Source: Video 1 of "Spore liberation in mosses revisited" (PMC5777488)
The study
The authors examine how humidity-driven (hygroscopic) movements of the teeth around the mouth of the spore capsule, and of the capsule itself, relate to spore release in the moss Brachythecium populeum. They combine high-speed filming with anatomy and electron microscopy.

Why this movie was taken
It records a single outer peristome tooth, initially dry, during hydration. All inner teeth and all but one outer tooth were cut away, the capsule was held in tweezers, tilted into distilled water and filmed there in lateral view through a stereomicroscope. There is no stain or fluorescent marker. In this single greyscale panel the dark mass on the right is the capsule, and the tooth is the slender dark structure at its upper left edge. The paper does not explain the paler, blurred shape below it. The camera ran at 1000 fps with every seventh image stored; the movie is labelled real-time. No clock or scale bar is visible; outer teeth average about 306 µm long.

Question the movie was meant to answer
Does the shape or position of the tooth change in water, and if so how, where along its length, and how fast?

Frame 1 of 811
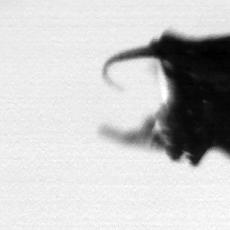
The outer peristome tooth is a hygroscopic actuator made of dead cell-wall material, so its movement needs no living cells, turgor or metabolism. In mosses with this kind of peristome, each tooth is built from wall remnants of neighbouring cell layers, forming plates joined back to back. When the outer and inner plates swell by different amounts, the tooth bends, much as a bimetal strip does. The rings of teeth around the capsule mouth thereby help to control when spores leave as humidity changes. Cutting away the inner teeth and all but one outer tooth removes contact with neighbours, so the experiment tests what one tooth does by itself when water enters its walls.

The tooth now appears to be in its dry or barely wetted starting posture. Its base runs forward from the capsule rim almost straight, while its distal part hooks inward, with the tip turned back toward the mouth. The base is broad and dark and the tip slender and pale, consistent with less wall material distally. The thin end would probably wet quickly and bend easily, whereas the base may be stiffer. One frame cannot show whether water has already begun to act, because no water front is visible.

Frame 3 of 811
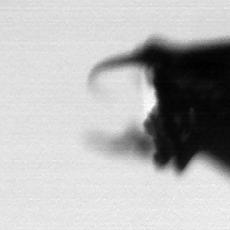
The tooth shows no clear hygroscopic response yet. The capsule and tooth have moved together, as expected when the tweezers tilt the specimen into the water. The capsule's rim and lower edge, the bend of the tooth and the blurred structure below it all shift forward and downward by similar amounts. The capsule has hardly turned in the plane of view, and the tooth's base slopes only about a degree more steeply against it, which is too little to count as bending.

The tooth still reaches about as far ahead of the mouth and keeps its inward hook. Its tip can no longer be traced because the specimen has gone out of focus, so a small early loosening of the curl could be missed. Water may already be touching the walls, but any swelling difference between the plates has not produced a resolvable change in posture. Angles and positions are best judged relative to the capsule from here on.

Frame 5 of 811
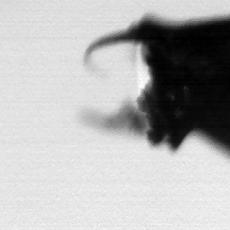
The tooth still holds its dry-type posture, with no hygroscopic bending that can be told apart from handling. Capsule, tooth and the blurred structure beneath have shifted upward and slightly forward together, reversing the earlier drop, so the tweezers are probably still positioning the specimen. Relative to the capsule, the base leaves the rim at much the same slope, and the small difference in the tooth's forward reach is within the uncertainty left by changing focus.

The distal part can be followed again as a thin, pale hook turning back toward the mouth, which argues against a large loosening of the curl while the tip was out of sight. If the walls are already wet, water has not yet produced enough unequal swelling between the plates to unbend even this slender end. The tooth may equally still be dry, since no water boundary is visible to mark when it was wetted.

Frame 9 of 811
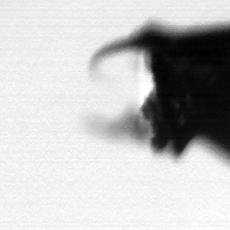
The tooth may be making its first hygroscopic movement, a slight inward sag at the limit of what can be resolved. Most of what moves is still handling: capsule and tooth first rise together and then drop back past their earlier level, and the capsule's lower edge and the blurred structure below the tooth make the same excursion.

Measured from the capsule, which has not turned noticeably, the base near the rim stays in place while the tooth around its bend hangs slightly lower, so its outer stretch slopes a few degrees more steeply. Its forward reach is only marginally shorter. The sag grows while the focus is still sharp as well as when it softens, so blur alone does not explain it. The distal part still turns inward toward the mouth; its tip has faded and the bend looks thicker, but the capsule's edges blur too, so defocus explains this better than swelling or thinning of the wall.

If real, the sag suggests that water has begun to swell the outer plate of the tooth more than the inner one. A slight loosening at the very tip remains possible.

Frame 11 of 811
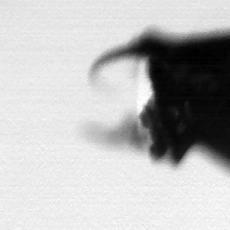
The tooth is beginning to bend inward, although the movement is still small beside the handling. Capsule and tooth sink together by nearly the same amount, but against the capsule the stretch around the bend has dropped a little further, while the part next to the rim has not moved. Since the start, the outer stretch has steepened by several degrees and the forward reach has shortened by a few percent.

The specimen has not turned in the plane of view, and the sag has grown in one direction while the focus came and went, so a real bend is the better reading; a small turn out of that plane cannot be excluded. The distal part still turns inward, with its faint tip again traceable toward the mouth, so the curl has not loosened greatly.

Unequal swelling of the plates is probably starting in the part between the rim and the hook. Thin walls that water reaches over a distance of micrometres could respond this soon after wetting, but the moment of wetting itself cannot be seen.

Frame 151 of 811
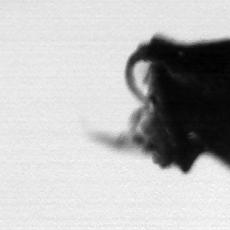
The tooth has now made a clear hygroscopic response, closing toward the capsule mouth. Its forward reach from the rim is roughly halved and its base bends sharply inward, about twice as steep against the capsule as before. The capsule outline has mostly just shifted, and the blurred structure below still reaches almost as far forward, so a turn in the tweezers is unlikely to explain this; sharper focus may explain the thicker look.

The closure is fast at first: about 60% of the lost reach goes within the first 0.15 s of this interval. The tooth then curls on more slowly into a ring whose distal part meets the mouth, tightest at about 0.65 to 0.8 s. The base therefore bends first, while the distal part is still curled. Only after the ring is tightest does the distal part straighten and slide down along the mouth, and by the present frame the forward reach is just beginning to increase again.

Water has probably swollen the outer plate of the base more than the inner one, with the opposite bending following in the distal part, though its end is hard to trace against the mouth. My early guess that the base would be the stiff, less responsive part now looks wrong. In other Brachythecium species the outer teeth also move inward as humidity rises (PMC6303758). In an intact ring, such closure would help hold spores back.

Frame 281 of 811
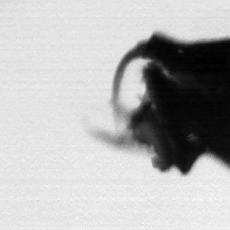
The tooth is now reopening, so its tight inward closure was transient. Its arch has widened steadily: the forward reach from the rim has grown by about a third, the basal bend has become gentler, and the distal part has swung down and out so that the middle hangs clear of the mouth. The capsule outline and the blurred structure below have hardly moved, which argues against turning in the tweezers. The movement took about 0.9 s, several times slower than the fast part of the closure, and it has not yet slackened.

One explanation is sequential swelling: the thinner or more accessible plate wets first and drives rapid closure, then the other plate catches up and cancels part of the bend. Release of an end caught on the mouth, or relaxing surface tension, could also contribute, but the smooth rise shows no sudden release.

Dark material at the lower mouth now projects farther and meets the distal part, perhaps as swollen or displaced tissue, and the pale tip cannot be followed past it. At the upper side of the mouth, a dark inner edge has begun to move forward of the rim and a thin pale gap has opened behind it. The tooth still arches over the mouth, so partial closure remains.

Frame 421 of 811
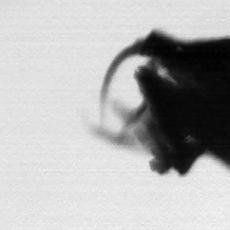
The tooth is still unbending outward, but more and more slowly. Its forward reach from the rim has grown by about another fifth while the capsule outline barely moved, so handling explains little of this. The bend is now a broader arch, and the distal part hangs nearly straight, with no clear inward hook. By the end of this roughly 1 s interval the tooth is almost still.

This fits the slower plate catching up in swelling and cancelling much of the early basal bend, while the distal part stays unrolled.

The mouth has changed too. Dark material at its lower side has thinned, leaving a pale, blurred band that at first bridges to the distal part of the tooth; a gap then opens between them at about 2.7 s. The tooth makes no jump when they part, so this contact, if it was one, was not what mainly held the tooth in. The dark upper inner edge sits farther ahead of the rim, and the pale gap beneath the tooth's base has brightened. Water displacing trapped air, or remnants of cut tissue swelling, could do this.

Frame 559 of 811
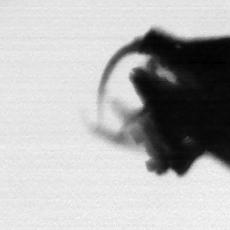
The tooth has now almost stopped moving, so its plates have probably come close to swelling balance. Over about 1 s its arch moved forward and up only about as far as the rim it hangs from. Measured from that rim, its forward reach and the depth of its traceable end are nearly unchanged. The curve still bends gradually through the base into a nearly straight distal part. This is a better candidate for the wet posture than the tighter arches before it, though slow creep could continue.

The rim itself is moving because the capsule mouth is widening: since the tooth was most tightly closed, the distance from its upper to its lower edge has grown by about 9%, more than the capsule has thickened farther back. The capsule wall probably swells and flares as it takes up water, as reported for another moss whose mouth enlarges when wet (PMC10656297).

Inside the mouth, the upper inner edge has advanced farther than the rim, and the pale gap behind it has widened. Slower swelling of cut tissue remnants, water replacing trapped air, or the wall lifting away could cause this. The tooth kept its shape while this edge advanced without visibly touching it. The tooth's thin walls probably equilibrate sooner than this bulkier tissue.

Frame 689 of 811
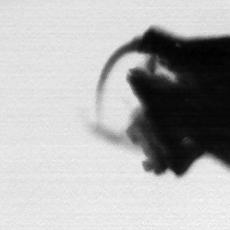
The tooth has held its wet posture for about another 0.9 s, which strengthens the idea that its plates are near swelling balance. Its arch has edged forward only about as far as the rim that carries it, and it keeps the same smooth basal curve and nearly straight distal part down to the point where its end fades. The main response was therefore over within a few seconds, although very slow creep cannot be excluded.

The mouth is less settled. Its rim is still widening slightly, and the inner edge and the small lobes at its lower side have advanced slightly farther than the rim, which fits continued swelling of the wall and of bulkier cut tissue. At about 3.9 s the blurred projection inside the lower mouth snapped back against the mouth within about 14 ms, where a shorter, paler flap then remained. So abrupt a jump suggests a bent remnant springing free, or surface tension from trapped air giving way, rather than gradual swelling. The tooth neither sprang nor sagged when this happened, so that material was not supporting the tooth's present curve.

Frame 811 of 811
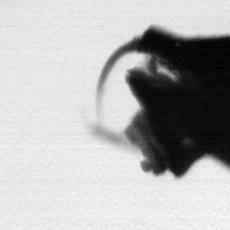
The tooth has kept its wet posture for another 0.85 s or so, with no movement beyond small shifts it shares with the capsule. Its plates are therefore probably close to swelling balance, although its traceable end fades against the blurred structure below, so contact there cannot be excluded.

Compared with its dry posture, the tooth has exchanged a straighter base and inward-hooked distal part for a curved base and nearly straight distal part. Water thus bent the two regions in opposite directions, probably because the plate that swells more differs along the length. Closure was tightest after about 0.8 s, and the partial reopening was largely over by about 3 s. The forward reach, which had halved, is back to nearly nine tenths of its dry value, while the base remains about 10° steeper against the capsule. The closure benefit I proposed earlier applies most strongly to the transient, since this isolated tooth ends only partly closed.

The thin lobes at the lower mouth have edged slightly farther forward, consistent with slower swelling of cut tissue, and the mouth is now about a tenth wider than at the start.

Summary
The outer tooth is a dead cell-wall actuator, powered by water uptake. Its back-to-back plates probably swell unequally, at different speeds and in different proportions along its length.

For about the first 0.2 s the tweezers move the whole specimen, but measured against the capsule the tooth is already starting to sag by frames 9 to 11 (about 0.06 to 0.07 s). It then closes fast: about two thirds of the reach it will lose is gone by 0.22 s. It curls on more slowly into a ring against the mouth, tightest at about 0.65 to 0.8 s, when its forward reach has halved. The base bends first; the distal part straightens and slides down only afterwards.

From about 0.85 s the arch reopens smoothly, slowing until about 3 s. The tooth then holds a curved base and nearly straight distal part to the end at 5.7 s, with nearly nine tenths of its dry reach restored. Meanwhile the capsule mouth widens by about a tenth, and goes on widening after the tooth has settled.

Thus fast closure overshoots and partly relaxes, probably as slower wall layers catch up. Living cells are not needed. In an intact ring, such closure could briefly restrict spore escape; outer teeth of other Brachythecium species also move inward in moist air (PMC6303758).

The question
This movie answers the question largely: shape and position clearly change, but the start of wetting and the extreme tip are not resolved. The base bends inward, as frame 151 shows against frames 1 and 5, carrying the tooth to the mouth. The distal part loses its inward hook, so the two regions bend in opposite directions. By frame 421 the tooth has largely reopened, and it stays there through frames 559 and 811.

Closure runs from about frame 9 to about frame 110, roughly 0.7 s, with most of it in the first 0.2 s; reopening takes a little over 2 s. Unequal plate swelling is inferred, and handling, defocus and contact with the mouth limit precision.

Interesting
1. The tooth overshoots its final wet posture. A companion pair of movies, which appears to show drying, has the reverse: after a water film retreats, the base swings far outward while the distal part hooks inward, then the base eases back to straight. An overshoot in both directions, the outward one away from the mouth, favours layers of the tooth that exchange water at different rates over a tip caught on the mouth. I am confident of the overshoot, less so of its cause. Repeated wetting of detached teeth, in humid air and in water, would test it.

2. The mouth responds too, more slowly. Its rim widens by about a tenth, similar to the wet enlargement reported in another moss (PMC10656297), and dark material at its upper inner edge moves ahead of the rim from about 1.4 s, with a pale gap opening behind it. This could be the swelling base of the inner peristome or other cut tissue. A thin remnant at the lower mouth also snaps back within about 14 ms at 3.9 s, without moving the tooth. The movements are clear, the identities are not. Sections, and filming after removing this material, would test them.

3. While the ring is tightest, well under half of the tooth's later traceable length is visible before it reaches the mouth, and a thin curved strand continues below that point; at frame 151 the two look continuous, and the strand moves with the tooth. The distal part may briefly curl outward, making an S shape, or a remnant may cling to it. My confidence is low. Two-angle filming with a marked tip would decide.

